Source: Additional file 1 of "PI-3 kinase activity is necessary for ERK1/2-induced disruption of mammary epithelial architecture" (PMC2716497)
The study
The authors grow MCF-10A human mammary epithelial cells on reconstituted basement membrane (Matrigel), where single cells form acini, hollow spheres of cells. The cells carry Raf:ER, a Raf kinase domain fused to a modified estrogen receptor domain, which 4-hydroxytamoxifen (4-HT) switches on to activate MEK1/2-ERK1/2. They test how this signalling, and PI-3 kinase, affect cell behaviour in formed acini.

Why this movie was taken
It is the control of a set of three (diluent; 100 nM 4-HT; 4-HT plus the PI-3 kinase inhibitor LY294002). A day 10 Raf:ER acinus was given diluent only, without added EGF. Nuclei are labelled with H2B:GFP (white); nothing else is labelled. Single panel, spinning disk confocal, 40x objective; z-slices over 20 µm were collected, but whether this is one slice or a projection is not stated. One image every 30 min for about 20 h, starting 20 h after treatment (24 h according to the figure legend). No scale bar or clock.

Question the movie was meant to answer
What do the cells of an acinus do over about 20 h without Raf:ER activation, as seen from their nuclei?

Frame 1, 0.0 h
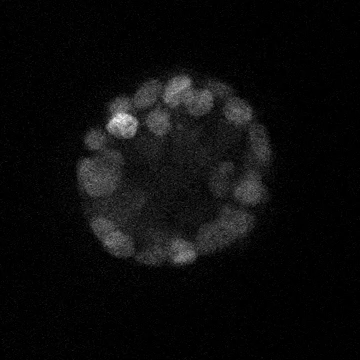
This MCF-10A acinus is a small sphere of mammary epithelial cells, its outer layer anchored to basement membrane. In such cultures, polarity, matrix contact and declining proliferation normally settle the outer cells, while inner cells lacking matrix die and leave a lumen. Raf:ER is the switch: 4-HT would release its kinase to drive MEK1/2 and ERK1/2, and the set of movies asks whether that makes settled cells move. Here the cells get only diluent and no added EGF, so the fusion should stay largely inactive and the movie shows the baseline.

The acinus now looks like a formed, largely hollow structure: H2B:GFP, built into chromatin, marks roughly twenty nuclei, mostly in a rounded rim around a centre nearly free of nuclei. That fits a lumen, though cytoplasm, membranes and basement membrane are unlabelled. A few nuclei sit inside the rim; they may belong to inner cells not yet cleared or to wall cells at another depth. Most nuclei are smooth ovals, as in interphase, with no clear metaphase plate or fragmented nucleus. One much brighter nucleus on the inner side of the rim has coarse chromatin texture, perhaps from higher H2B:GFP expression, sharper focus or early condensation; later frames may tell.

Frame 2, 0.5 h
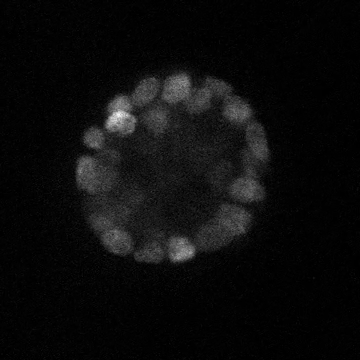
The wall cells hold their places: over this half hour nearly every nucleus in the rim keeps its neighbours, the whole acinus shifts only slightly as a unit, and no cell divides, dies or leaves the wall. That fits a settled epithelium with Raf:ER off, although 30 minutes is too short to rule out slow movement.

The bright nucleus on the inner side of the rim keeps its size and coarse texture without forming a metaphase plate or breaking up. Prophase usually moves on within about this time, so high H2B:GFP expression in an interphase cell is now the likelier explanation.

Several nuclei nearer the lumen have dimmed while some rim nuclei look crisper, and the broad patch in one flank now resolves into an outer nucleus beside a fainter one. A small change in focal depth probably explains this better than loss of inner cells.

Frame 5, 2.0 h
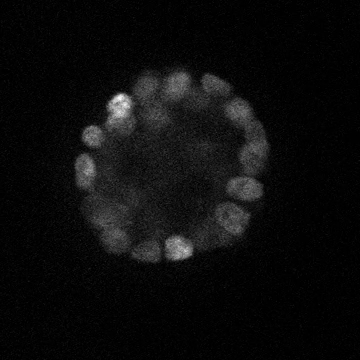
The acinus stays quiet through 2 h: its wall cells keep the same order around the lumen, and none divides, fragments or leaves the rim. Without Raf:ER activation, cell-cell adhesion and matrix anchorage are probably enough to hold them in place.

What changes is which cells the optical section catches. The bright inner nucleus fades steadily while its outer neighbour brightens to take over, yet the two do not swap places. A similar handover happens between two overlapping nuclei on the opposite flank. H2B is a stable chromatin protein, so such fading without division or fragmentation points to a change in depth, from focal drift or a slight tilt of the acinus. High H2B:GFP expression may still contribute, but my earlier note gave focus too little weight.

Faint inner nuclei also fade as several rim nuclei sharpen, consistent with a section nearer the equator. Dark spots inside some nuclei are probably nucleoli, supporting interphase.

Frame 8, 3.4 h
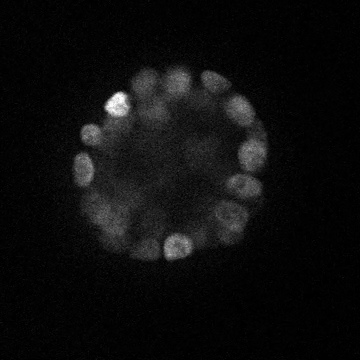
The wall cells keep their order around the lumen, and still none divides, dies or leaves the rim, as expected of a settled epithelium without Raf:ER activation. The cell with the brightest nucleus is the one to watch: its H2B:GFP signal rises gradually and, by 3.4 h, its outline has turned angular and notched. Chromatin condensation in early mitosis could do this, as could early death, but the nucleus has hardly shrunk and shows neither plate nor fragments. Better focus on a strongly expressing cell remains possible.

Elsewhere, overlapping nuclei continue to trade prominence in opposite senses. Beside the brightest nucleus the inner neighbour fades, whereas in the flank nearest the bottom-left of the acinus an outer nucleus fades and those further inside strengthen. That weakens my idea of a simple approach to the equator; a slight tilt, slow rolling of the acinus, or small independent cell shifts in depth fit better. Faint haze within the lumen probably comes from cells above or below.

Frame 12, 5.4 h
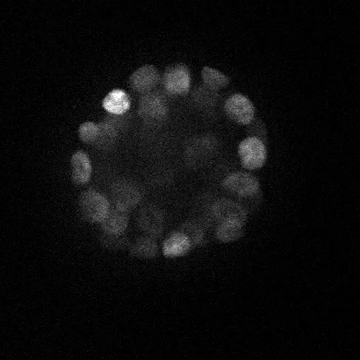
The epithelium keeps its settled, non-dividing state through 5.4 h: the nuclei that stay in the section keep their order, and the whole acinus shifts only slightly as a unit. The cell with the brightest nucleus now argues against both mitosis and death. Its angular, notched outline has given way to a smoother oval of similar size, with no plate, separating chromosomes or fragments over two hours. Strong H2B:GFP expression in an interphase cell is the best reading; the outline changes may reflect cytoskeletal forces or a different cut through the nucleus.

The bottom-left wall cells resolve into separate nuclei, but not the same set as at the start. The outer nucleus that was fading there goes on fading, to less than half its first brightness, while neighbours above it and further inside come up in its place. At the upper-left the change ran the other way, with an inner nucleus lost and its outer neighbour gained. Opposite changes on opposite sides fit a slow tilt of the whole acinus, which brings other wall cells into the section without any neighbour exchange. A faint nucleus over the lumen also becomes clearer, but without gradual entry from the rim; it probably belongs to a cell above or below the section, though a residual luminal cell remains possible.

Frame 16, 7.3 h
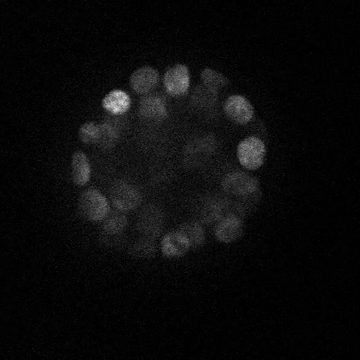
The settled wall still holds at 7.3 h: the nuclei that remain in view keep their order, and none divides, fragments or leaves. Nor does the acinus rotate persistently in the plane of the section, because the rim nuclei keep their angular positions. In other studies, young MCF-10A acini rotate coherently while assembling basement membrane; this day 10 structure is probably past that stage. The rim is not made of quite the same cells as at 0 h, since several wall nuclei at the lower left and on the right flank were replaced by neighbours at other depths, so a limited early tilt remains likely.

The change in this interval is different. Outer nuclei now dim on the left, upper left, right and base alike, by roughly a quarter to a half, while nuclei just inside them lose only about a tenth. That fits the section sliding away from the equator better than further tilting. The cell at the base dims most, and by 6.8 h its nucleus shows a dark interior, probably a nucleolus in an interphase nucleus cut at another level. In the bottom-right flank, the inner nucleus fades gradually, leaving its round outer neighbour distinct; without fragments, death is unlikely. The brightest nucleus dims by about a quarter at nearly unchanged size, further supporting interphase. The faint nucleus over the lumen stays put, so its depth remains unresolved.

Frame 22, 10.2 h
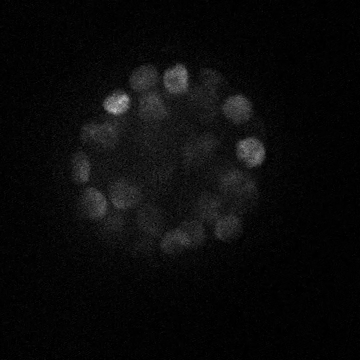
The wall cells are still settled at 10.2 h, about halfway through: each bright rim nucleus keeps its place and neighbours, and none visibly divides, dies or leaves. Cells migrating within the epithelium would probably have exchanged neighbours by now, so the quiet baseline without Raf:ER activation is more convincing than in the first hours. Nuclear H2B:GFP reports neither ERK activity nor small membrane movements.

H2B:GFP weakens gradually across much of the acinus, with no shrunken or broken nuclei. The loss is uneven: in the upper-left flank and at the base, outer nuclei lose about a third or more of their signal, whereas the inner nucleus at the lower left and the faint one over the lumen hardly dim. Bleaching should affect all of them, so the section sliding further from the equator probably accounts for most of it, and the dark spot in the basal cell's nucleus is lost with it.

The cell with the brightest nucleus shows brief notches at 8.3 and 9.8 h without progressive condensation. These are probably nucleoli or folds cut at changing levels, again fitting interphase.

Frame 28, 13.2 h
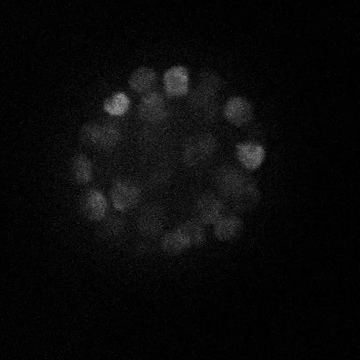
The wall cells remain settled at 13.2 h: every rim nucleus that can be followed keeps its neighbours, and none divides, fragments or enters the lumen. Without Raf:ER activation, cells that have kept their places this long are probably held by stable cell-cell and matrix contacts, although neither is labelled.

Individual nuclei still change outline in place. The brightest goes from oval to rounder and then shows a shallow notch, while the strongly labelled nucleus on the right flank, round for most of the interval, is flattened on its upper side in the last frame. Neither condenses into a plate or breaks up, so cytoskeletal forces or a different cut through an interphase nucleus are likelier than mitosis or death.

In that same last half hour the whole acinus steps toward its base by about a tenth of a nuclear width, upper, flank and basal nuclei all in the same direction. This is movement of the whole structure or its gel, not migration within the wall, and the flattening that coincides with it could partly be the changed cut. The faint nucleus over the lumen has stayed put for hours, favouring an anchored wall cell at another depth over a loose luminal cell.

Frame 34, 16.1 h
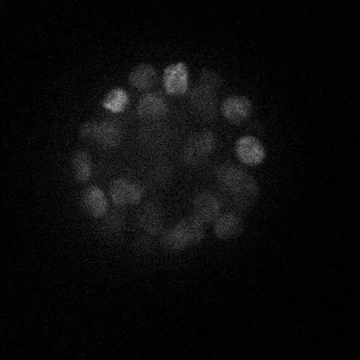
The wall cells remain settled at 16.1 h: each rim nucleus that can be followed keeps its place and neighbours, and no cell visibly divides, dies or enters the lumen. Within the first half hour the whole acinus steps back to about where it was before 13.2 h, its upper and basal cells moving the same way, so this is a brief displacement of the whole structure or the gel rather than migration within the epithelium.

The strongly labelled nucleus on the right flank rounds up in that same step and then stays largely rounded, so its flattening was a brief deformation or an oblique cut, not the start of mitosis or death. The brightest nucleus likewise loses its notch, then becomes angular again without condensing. The long fading of H2B:GFP has stopped and nuclei regain about a tenth of their signal, most of all the inner ones. Bleached GFP would not come back this way, so the earlier dimming probably came largely from the level of the section or the illumination. At the base, two nuclei blur into one elongated patch; with no mitotic figure or fragments, overlap at a changed depth is the likeliest reason.

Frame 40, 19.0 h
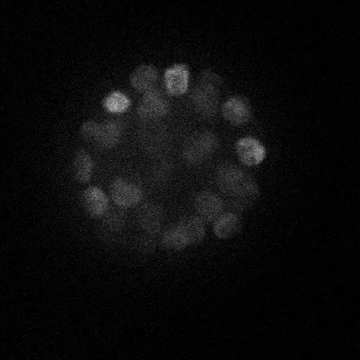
The acinus is still a settled epithelium at 19.0 h: from about 4 h on, when the section became stable enough to follow them, the rim cells have kept their places and neighbours, and none visibly divides, dies or enters the lumen. Mitosis usually lasts long enough to be caught at 30-min intervals, so roughly twenty cells without a mitotic figure suggest low proliferation. With EGF, MCF-10A acini still grow between days 8 and 12 (PMC2666639), so the lack of added EGF may contribute here. This is the baseline against which 4-HT-induced movement can be judged, though it is one acinus, and neither ERK activity nor adhesion is labelled.

Nuclei still change outline in place. The brightest has a deep notch at 16.6 h, rounds up by about 18.5 h and is a flattened oval at 19.0 h, so the notch was reversible, unlike apoptotic breakup. The angular nucleus beside it at the top shows a dark interior, probably a nucleolus. H2B:GFP recovers a little further, again mostly in the inner nuclei. The blurred basal patch again resolves into two nuclei, supporting overlap.

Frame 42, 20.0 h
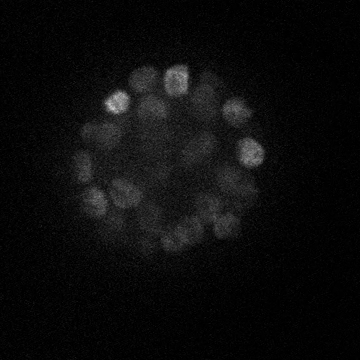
The wall cells stay settled through 20.0 h, the end of the movie: every rim nucleus that can be followed keeps its neighbours, the faint nucleus over the lumen stays put, and no cell divides, dies or leaves the wall. That strengthens the baseline: without Raf:ER activation, the cells of this acinus do not visibly migrate past one another.

Nuclear outlines still change. The brightest goes from a flattened oval to a rounder, tilted shape, and the nucleus on the upper-right flank shows a small outward point at 20.0 h, without condensation into a plate or fragmentation. Cytoskeletal forces or a different cut through an interphase nucleus could explain both. At the base, the overlapping pair stays in place with nearly steady signal in both nuclei, so neither cell is moving in or out of the wall there. How adhesions hold this order cannot be read from H2B:GFP.

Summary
MCF-10A cells in Matrigel build a hollow sphere, with an outer layer held by matrix and neighbours. Normally, falling proliferation and polarity settle that layer while unanchored inner cells die. Raf:ER can drive MEK1/2-ERK1/2, but with diluent only it should stay largely inactive.

At 0 h, about twenty H2B:GFP nuclei form a rim around a largely nucleus-free centre, consistent with a lumen. From 0 to about 5 h, overlapping nuclei trade prominence in opposite senses on opposite sides, and several wall nuclei are replaced in the section by neighbours at other depths. A limited tilt of the acinus is the likeliest cause. From about 5 to 10 h, outer nuclei dim on several sides while inner ones hold, which fits the section sliding away from the equator. From about 4 h to the end, nuclei that can be followed keep their neighbours. The whole acinus makes small steps as a unit, one of them out and back at 13.2 h, and individual nuclei notch, flatten and round up again. I saw no mitotic figure, fragmented nucleus or cell leaving the wall. H2B:GFP dims until about 13 h and then partly recovers, so depth or illumination explains more of the dimming than bleaching. The wall is probably held by stable adhesions, which are unlabelled.

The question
Without Raf:ER activation, the cells stay in place: over about 20 h they do not visibly migrate past one another, divide, die or enter the lumen, and the acinus does not rotate persistently. The movie answers this clearly for nuclear positions in the cells that can be followed. The 7.3, 16.1 and 20.0 h frames show it best, with nearly the same arrangement throughout. In the companion 4-HT movie the rim loses its pattern within a few hours: profiles of the rim about 3.4 h apart correlate at 0.3, against 0.96 here. So the stillness is not a failure of the imaging to show movement. The answer is only partial for the acinus as a whole: identities are uncertain in the first 4 to 5 h, cells at other depths may be missed, and membranes, adhesion and ERK activity are invisible. It is also one acinus per condition.

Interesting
1. Nuclei change outline reversibly in settled cells. The brightest is angular at 3.4 h, oval at 7.3 h and deeply notched at 16.6 h, then rounds by about 18.5 h. Actomyosin forces could reshape nuclei without moving cells. Moderately sure of the outline change, less of its cause, since a different optical cut could mimic it; one flattening, at 13.2 h, coincides with a step of the whole acinus. Test with full z-stacks, lamin and actin labels, and myosin inhibition.

2. Several nuclei lie inside the rim, including one over the lumen that stays put for hours. They may be wall cells at another depth, which I favour, or surviving inner cells in an incompletely cleared lumen. Low confidence. Test with 3D reconstruction, membrane and laminin labels, and cleaved caspase-3.

3. Roughly twenty cells show no mitosis in about 20 h, suggesting low proliferation or arrest. Fairly sure for followed nuclei; arrest itself is a guess, and missing EGF may contribute, since acini with EGF still grow between days 8 and 12 (PMC2666639). Test with EdU, Ki-67 or a FUCCI reporter, with and without EGF, in many acini.

